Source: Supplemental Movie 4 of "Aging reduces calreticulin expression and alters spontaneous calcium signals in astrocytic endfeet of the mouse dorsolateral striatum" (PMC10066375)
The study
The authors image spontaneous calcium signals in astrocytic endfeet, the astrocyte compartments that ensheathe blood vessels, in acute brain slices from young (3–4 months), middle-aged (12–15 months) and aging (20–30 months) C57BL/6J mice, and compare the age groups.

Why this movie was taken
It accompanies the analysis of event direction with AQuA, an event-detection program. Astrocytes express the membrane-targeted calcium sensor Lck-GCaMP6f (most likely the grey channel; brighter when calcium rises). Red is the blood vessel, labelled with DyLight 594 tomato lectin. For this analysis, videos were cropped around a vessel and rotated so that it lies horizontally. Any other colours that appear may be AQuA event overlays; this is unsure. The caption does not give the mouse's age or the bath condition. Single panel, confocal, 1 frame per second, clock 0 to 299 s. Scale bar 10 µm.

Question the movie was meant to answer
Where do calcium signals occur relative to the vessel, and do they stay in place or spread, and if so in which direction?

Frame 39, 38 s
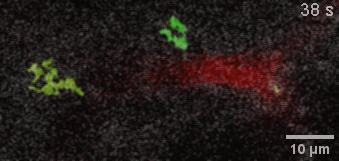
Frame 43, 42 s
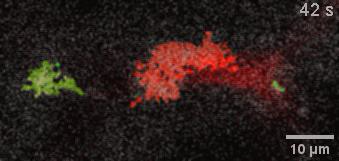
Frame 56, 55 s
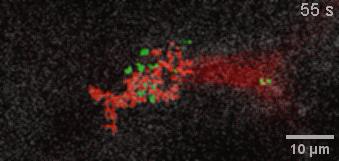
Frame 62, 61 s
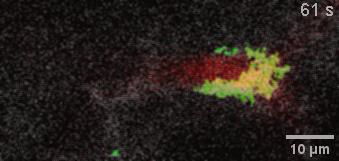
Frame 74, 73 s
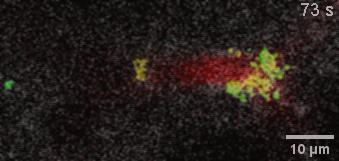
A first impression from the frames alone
One neuropil site repeatedly lights up before the neighbouring endfoot fires, as if it were a gateway process. The notes treat these patches one by one, but they overlap in place. A patch is active here at 38 s, before the 41 s endfoot event. It is active again at 145-158 s before the 159 s event, and at 235-239 s before the 240 s event. The same place joins as an outgrowth in events that start elsewhere (76, 102, 125, 281 s). A compact patch there at 196 s ignites nothing, although the endfoot had then been quiet for about 30 s and has refired after 14-20 s at other times. Inference: this is probably a fixed process connected to the endfoot that can trigger it or be invaded by it, with success depending on something other than simple recovery time. Three successes and one clear failure could still be chance.

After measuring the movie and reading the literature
Side patch repeats but no gateway is shown
In one movie of one brain vessel, a small spot beside an astrocyte endfoot has its own calcium flashes; three of the eight endfoot firings came after such a flash, which chance can explain, and only one of those three began as a patch joined to the spot.

The gateway claim did not pass its tests. Leads are within chance, only one of three is contiguous with the endfoot, and a distant patch is as time-locked. The causal test, stimulating the spot, cannot be run on a movie. The spot itself is real.

What is seen. In one vessel and one movie, a place just above the faded vessel stretch has its own calcium rises at 36, 145, 193 and 235 s, which persist in pixels away from any overlay. They share a position and overlap the endfoot's outgrowth. In-plane drift is negligible. Three of four rises are followed by an endfoot event, after 5, 14 and 5 s; the 193 s rise is not. Of eight endfoot events, the site leads three, follows four by about 1-5 s and is near-simultaneous in one.

Against a gateway. First, timing: two of four leads within 5 s give p=0.07-0.14, and three of four within 15 s p=0.18-0.25. With four episodes power is low, so this is absence of support, not disproof. Second, geometry: at 41 s the endfoot starts about 10 µm away, sharing no active pixels with the site at any of four settings. At 240 s its far low edge brightens first, on top of activity present since 213 s. At 159 s the first blob does join the site, but also the right upper wall, active from 153 s. Third, specificity: six of eight onsets of a patch 27 µm away fall within 7 s of an endfoot event (p=0.023), although its trace correlation with the endfoot is not significant.

For a gateway. The cross-correlation peaks at zero but is skewed towards site-first lags; the 159 s event is contiguous; in Movie 2 three of eight wall events had a large preceding off-wall patch. Across Movies 1-3 the figure is six of 37, with median null fractions near 0.6, in a test that caught only one of the three known episodes cleanly.

The source paper. Fig. 2d appears to print 235-243 s as its 'towards' example and 93 s as 'away'. I found no repeating site or failures in the text read; the Reporting Summary was unreadable. The raw 'towards' example holds two foci that AQuA joined.

Literature. Conditional spread from processes, with failures, is known for astrocyte somata (PMC11089000; PMC11649242), and hot spots spreading in endfeet are known (PMC7758506). What is left is one re-used spot in one movie.

Verdict. A locally active spot lit with or after the endfoot in five of eight events. That it is one process, and that calcium travels from the endfoot into it, are inferences. A true gateway stays possible at about 8-10%.

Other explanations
1. Gateway that triggers the endfoot (about 10%). For: 3 of 4 site-first episodes precede a foot event; 1 of 3 contiguous. Against: chance p=0.07-0.25; 41 s ignites about 10 µm away with no shared pixels; at 240 s the far low edge leads. An out-of-plane route is untested.
2. Shared or regional drive (about 18%). For: a patch about 27 µm to the left has 6 of 8 onsets within ±7 s of a foot event (p=0.023), and 6 of 9 site onsets fall within ±5 s of a left onset (p=0.037), both uncorrected. Against: left-foot cross-correlation is not significant (0.19; far-lag 95th percentile 0.26), and site-left is modest (0.36).
3. Trigger elsewhere (about 7%). For: right endfoot active from 153 s before 159 s; first foot blob joined to the right upper wall at 124, 159 and 278 s at all four settings (3 of 8), and at 291 s in two of four; low edge raised before 240 s. Against: right-hand onsets at 112, 203 and 227 s have no foot event within 6 s.
4. Segmentation or overlay artefact: rejected for the patches, which persist away from overlay pixels. But AQuA joined two raw foci into one red event at 235-248 s.
5. In-plane drift: rejected. Focus change: not directly tested.

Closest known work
Nearest opened: PMC11089000 (passages). Hippocampal astrocytes in vivo: activity starts in distal processes and reaches the soma conditionally, with some events fading. Same: local start, conditional spread, failures. Differs: soma not endfoot, awake, large sample.
PMC10066375 (source, opened): spread towards and away from the vessel, including this episode; no repeat-site analysis.
PMC11649242 (opened, passages): local domains spread cell-wide above about 23% arbor activation. Differs: sensory-evoked, whole cell.
PMC7758506 (opened, passages): hot spots spreading regionally within endfeet. Differs: whisker-evoked; no off-wall precursor in passages seen.
PMC6726244, PMC4632942, PMC7957061: abstracts only.
LEFT AS NEW: only the re-use of one off-wall spot, alone, before or after one endfoot, in one movie. Searches: checks.

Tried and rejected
Overlay leakage as the source of the patches. Drift by vessel registration gave exactly zero because the red layer is a still image; discarded and replaced by grey-channel medians. Amplitude as predictor of ignition: the failed patch is weakest (+16 against +22 to +32), but with one failure this is untestable. Quiet time as sole determinant: likewise untestable. Other-movie script first crashed, rerun with a slightly higher activity threshold and an automatic vessel mask. Ignition-blob measure depends on threshold for 73, 93, 240 and 291 s. Site-first episodes were selected after seeing the movie; p values are uncorrected.

